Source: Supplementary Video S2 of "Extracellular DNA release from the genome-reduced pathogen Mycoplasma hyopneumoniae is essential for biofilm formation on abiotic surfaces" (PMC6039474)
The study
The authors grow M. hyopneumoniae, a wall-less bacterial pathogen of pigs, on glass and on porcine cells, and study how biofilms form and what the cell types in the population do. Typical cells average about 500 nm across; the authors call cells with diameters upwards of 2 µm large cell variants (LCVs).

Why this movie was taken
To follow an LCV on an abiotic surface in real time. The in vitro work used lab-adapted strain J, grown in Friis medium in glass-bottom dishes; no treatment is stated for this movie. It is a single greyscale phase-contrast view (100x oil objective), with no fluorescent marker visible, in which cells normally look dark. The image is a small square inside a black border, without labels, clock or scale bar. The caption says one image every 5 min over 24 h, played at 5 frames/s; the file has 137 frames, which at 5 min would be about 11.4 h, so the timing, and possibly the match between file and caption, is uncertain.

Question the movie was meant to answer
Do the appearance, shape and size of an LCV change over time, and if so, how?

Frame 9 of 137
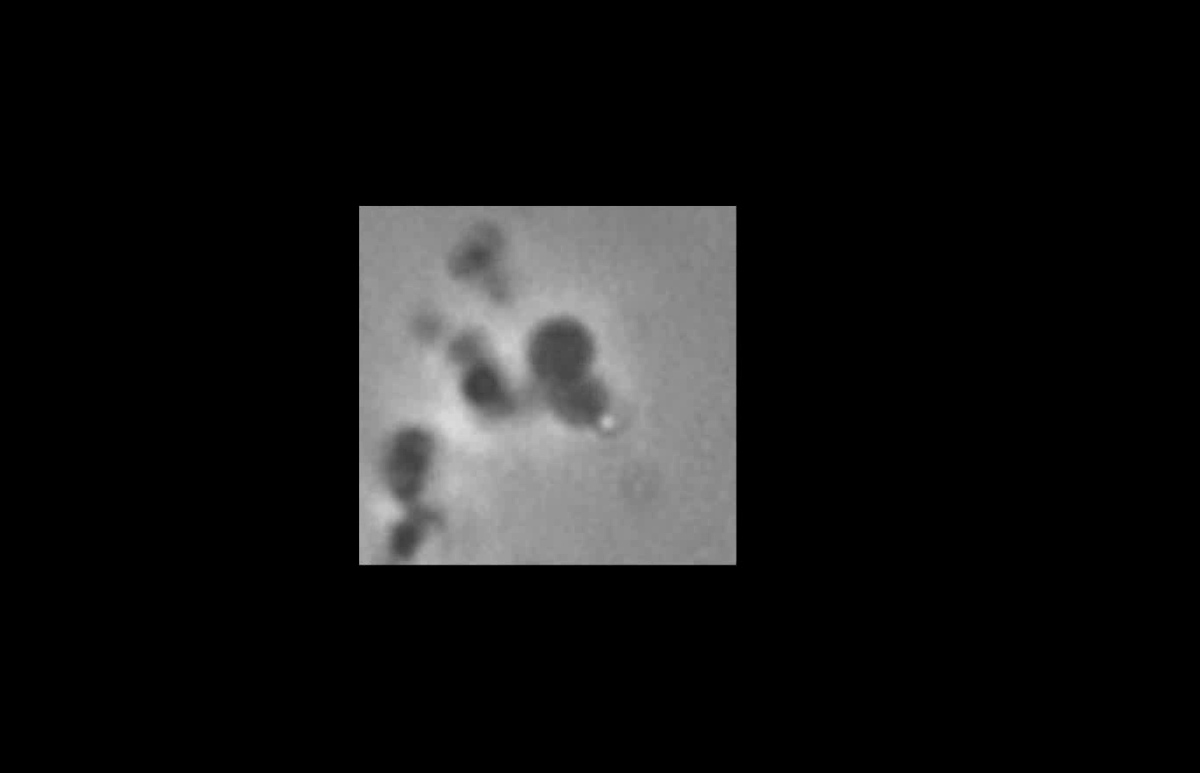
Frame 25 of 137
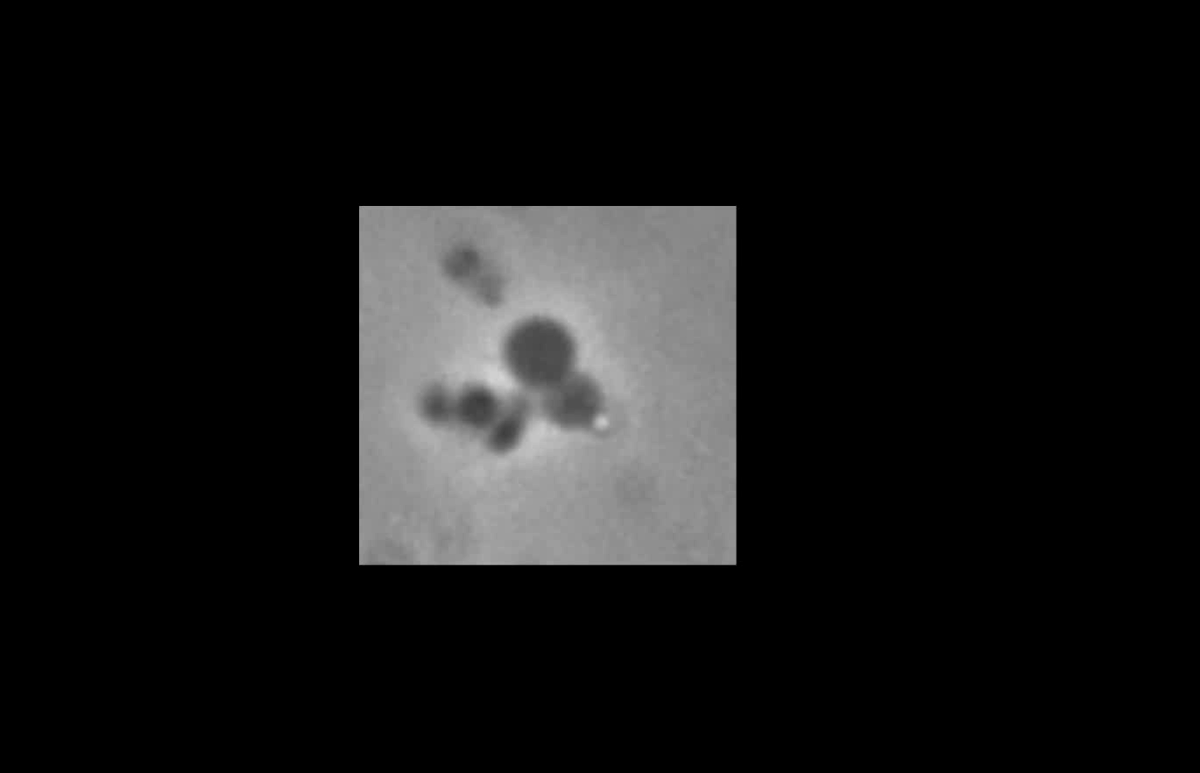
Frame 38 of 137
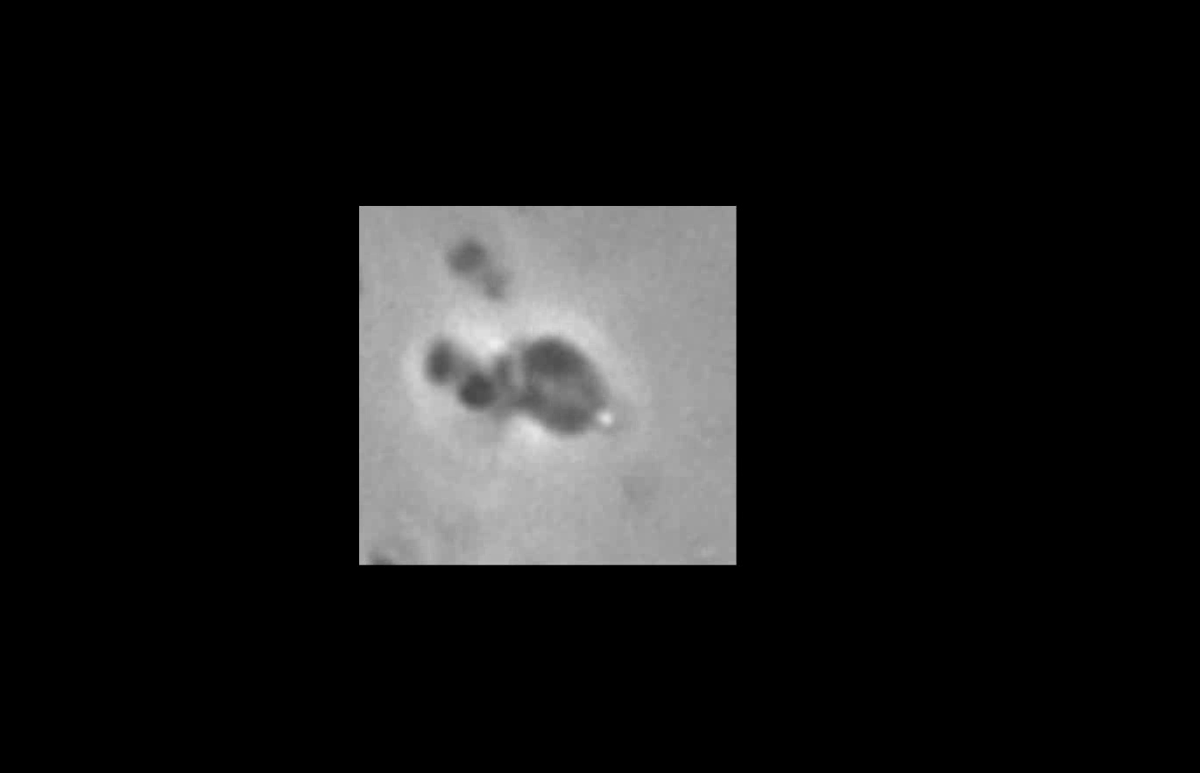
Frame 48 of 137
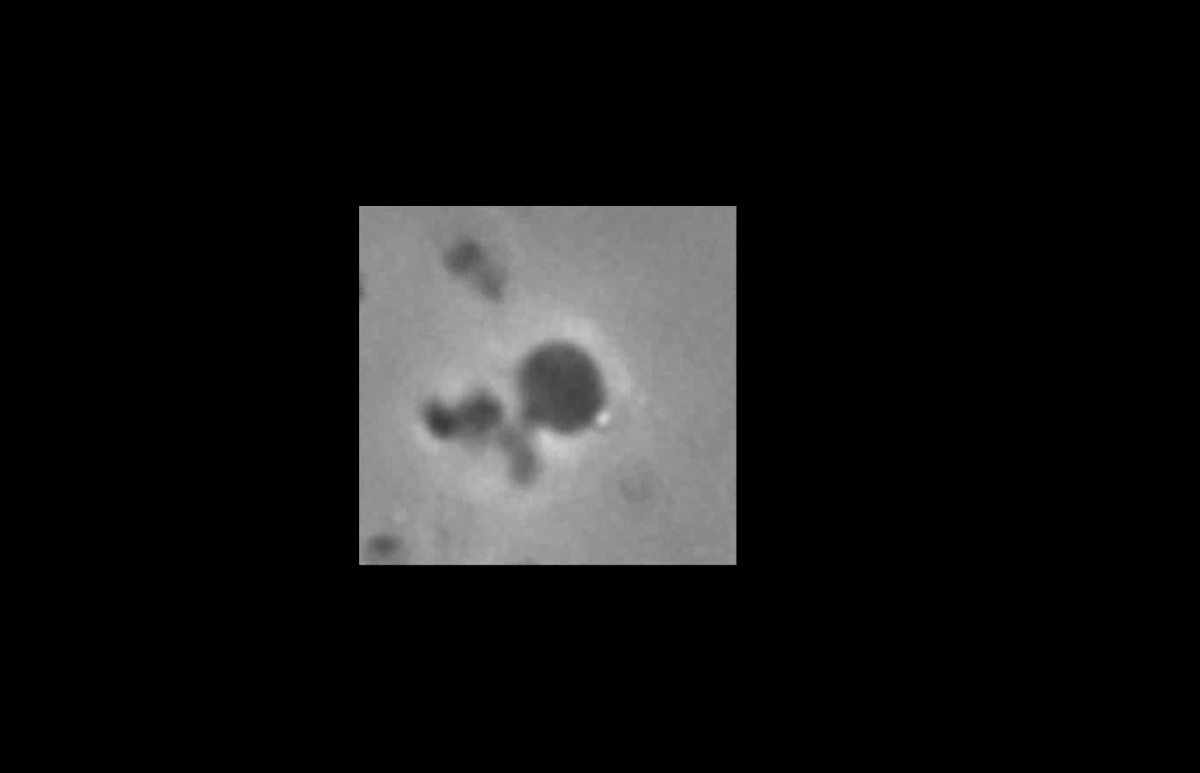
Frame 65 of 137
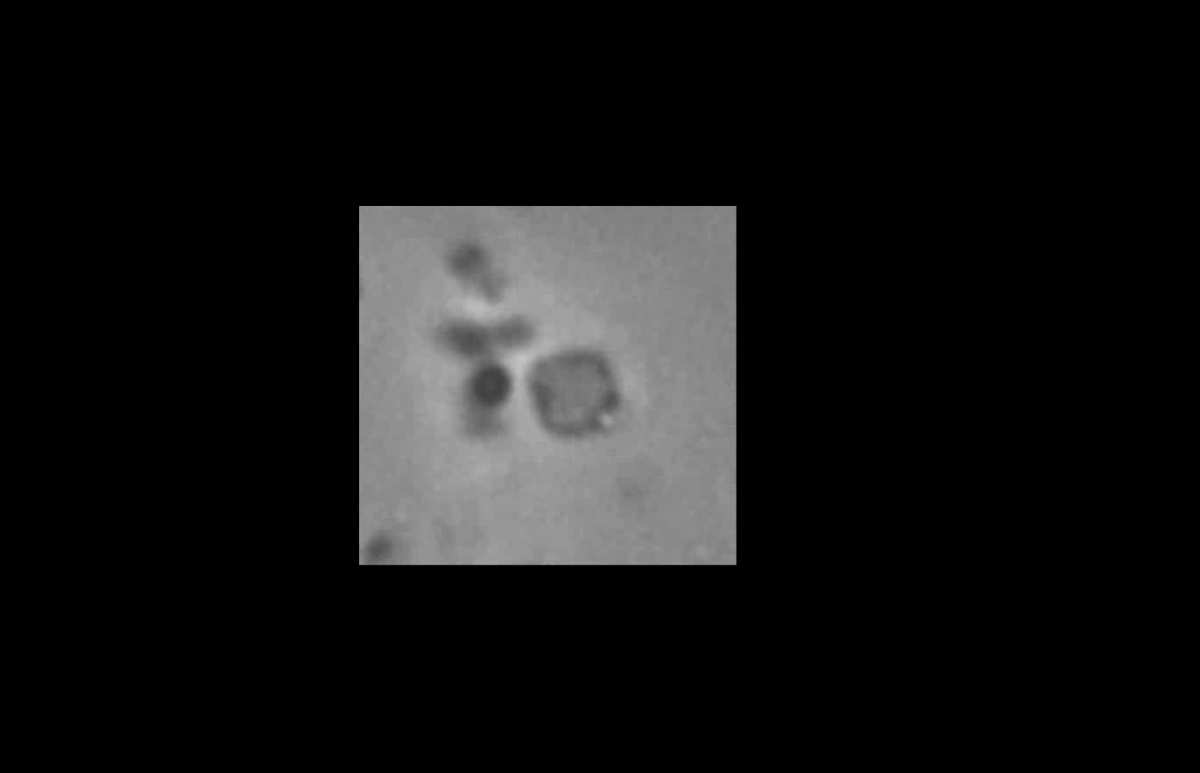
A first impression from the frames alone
The LCV probably fuses with its partner, then rounds into one larger cell. Seen: two dense cells keep separate outlines and a clear notch through frame 28. By frame 32 one outline encloses both, the notch never returns, and by frame 47 there is a single dense round cell. The notes place the merger between two consecutive frames, and the rounded cell is only about 4% wider than a sphere of the summed volumes. Known: without a wall, two membranes can meet directly, and mycoplasmas and protoplasts can be made to fuse. Inference: coalescence would be one way to make or enlarge LCVs without growth. The two bodies could also be an incompletely divided cell re-merging through an existing neck, which would be reversed division rather than fusion of independent cells. The background describes LCVs by size only, not by how they enlarge.

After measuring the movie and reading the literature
Two touching wall-less bacteria become one
In one time-lapse of a wall-less pig pathogen, two touching round cells appear to become one body between two frames (1 event in 3 movies), but it cannot be told whether they were separate cells or two halves of one cell that had not finished dividing.

The decisive test is missing: there is no label or z-stack to show that membranes and contents joined. What follows rests on outlines from 1 event in 1 of 3 movies.

A wall-less bacterium has only its membrane to hold its shape, so two touching cells could become one. In Video S2 a large and a smaller round cell sit nearly tangent, with a notch, through frame 29; at frame 30 one smooth oval occupies both places. Minor axis goes from 57.6 to 76.3 px and solidity from 0.879 to 0.974. The granule and satellites persist across the step, though positions jitter by 11-13 px there, so a splice is unlikely.

Overlap is also unlikely, but not impossible. At frame 8 tilt nearly hid the notch, and it came back. Yet discs of radius 33.0 and 26.5 px cannot stack into one of 44.3 px, the body became paler as its projection grew, and the ghost has one rim.

One number of the first reader is not reproduced. The final cell is about 11-17% wider than a sphere of summed volume, not 4%; an earlier, poorer fit did give values nearer 4% and was rejected because its circles missed the small cell. Outline area stays about constant: ratio 0.98-1.02 at matched thresholds, 1.1 by disc fits. If both stages are spheres, membrane was pooled and volume rose about 1.4-1.6 fold. That would fit the lobed body of frames 31-43, the round body at 46-47 and the ghost at 51, but water uptake and any link to ghosting are inference, and flattening would change the estimate.

Fusion of independent cells is not shown. The pair is attached from frame 1. In S1 one LCV reversed from a shallow notch to round in a single 5-min step and later constricted into a similar two-body shape, so re-merging of unfinished siblings is favoured. Against that, S1 did not re-round once its neck was deep, and the pair in S3 stayed two in the frames sampled. The event repeats in 0 of 2 other movies. Light damage, which the authors mention for this imaging, is an untested trigger.

The passages and figures of the paper that I read describe ghosting, budding, division and lysis, not merging; the image of Supplementary Fig S4 was not seen. The nearest paper opened, a review, reports induced mycoplasma fusion and giant Acholeplasma cells from fusion or lagging division. What is left as new is one filmed apparent merger in this species: a new case of a known kind.

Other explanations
1. Fusion of two separately closed cells (about 30%). For: near-tangent spheres with a deep notch; in frame 3 the partner is not seen at the granule and is back in frame 4; deep necks in S1 did not reopen. Against: no approach is filmed, the pair starts attached; no label.
2. One cell lying over the other (about 7%). For: frame 8 nearly loses the notch by tilt and recovers it; frames 31-38 have a pale centre. Against: discs of 33 and 26.5 px cannot stack into one of 44.3 px; at frame 30 projection grows and the body gets paler (0.633 to 0.679); the ghost has one rim.
3. The partner leaves or lyses while the LCV flattens or swells (about 4%). For: the paler, larger frame 30; a ghost is later seen in this cell. Against: the oval covers both former positions and still abuts the granule.
4. Splice, focus or drift artefact (about 4%). For: positions jitter by 11-13 px around this step and there is no clock. Against: granule and satellites persist; correlations are like those of the previous step.

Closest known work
PMC9030286 (opened in passages), the nearest: a review saying that mycoplasmas fuse with each other when induced, e.g. by PEG (citing Tarshis 1991), and that giant Acholeplasma laidlawii cells arise probably by fusion or by division lagging replication (citing Brunner 1980). Same: wall-less mollicutes and the same two candidate explanations. Differs: other species, no filmed merger in the passages read. The two cited originals were not opened.
PMC9430406 (opened in passages): induced, labelled fusion of L-forms with time-lapse of fused cells. Differs: induced, different organism.
PMC10963365 (opened in passages): reversible shape changes in Gram-positive protoplasts; no merger in the passages read.
PMC6039474 (source, opened): S1 shows division of an LCV, the opposite direction.
What is left as new: one filmed apparent merger in M. hyopneumoniae without a stated inducer, with sizes before and after. Eight searches found no other; they cover titles and abstracts of open papers only.

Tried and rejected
First segmentation filled the whole crop and was discarded. Radial circle fits were unstable for the small partner; by half-level 0.5 that method gave a volume ratio of 1.15 and by 0.65 one of 1.04, closer to the first reader's 4%, but with small-cell circles that visibly missed the cell, so it was not used. The unbounded two-disc fit diverged in most frames and was replaced by a bounded fit that stayed stable in frames 4-29. Thresholds 0.65 and 0.70 gave patchy areas (ratios 1.62, 1.09) and were not used. Overlap, splice and partner loss were examined and judged unlikely. A match of Fig 6B/E to this cell was not established.

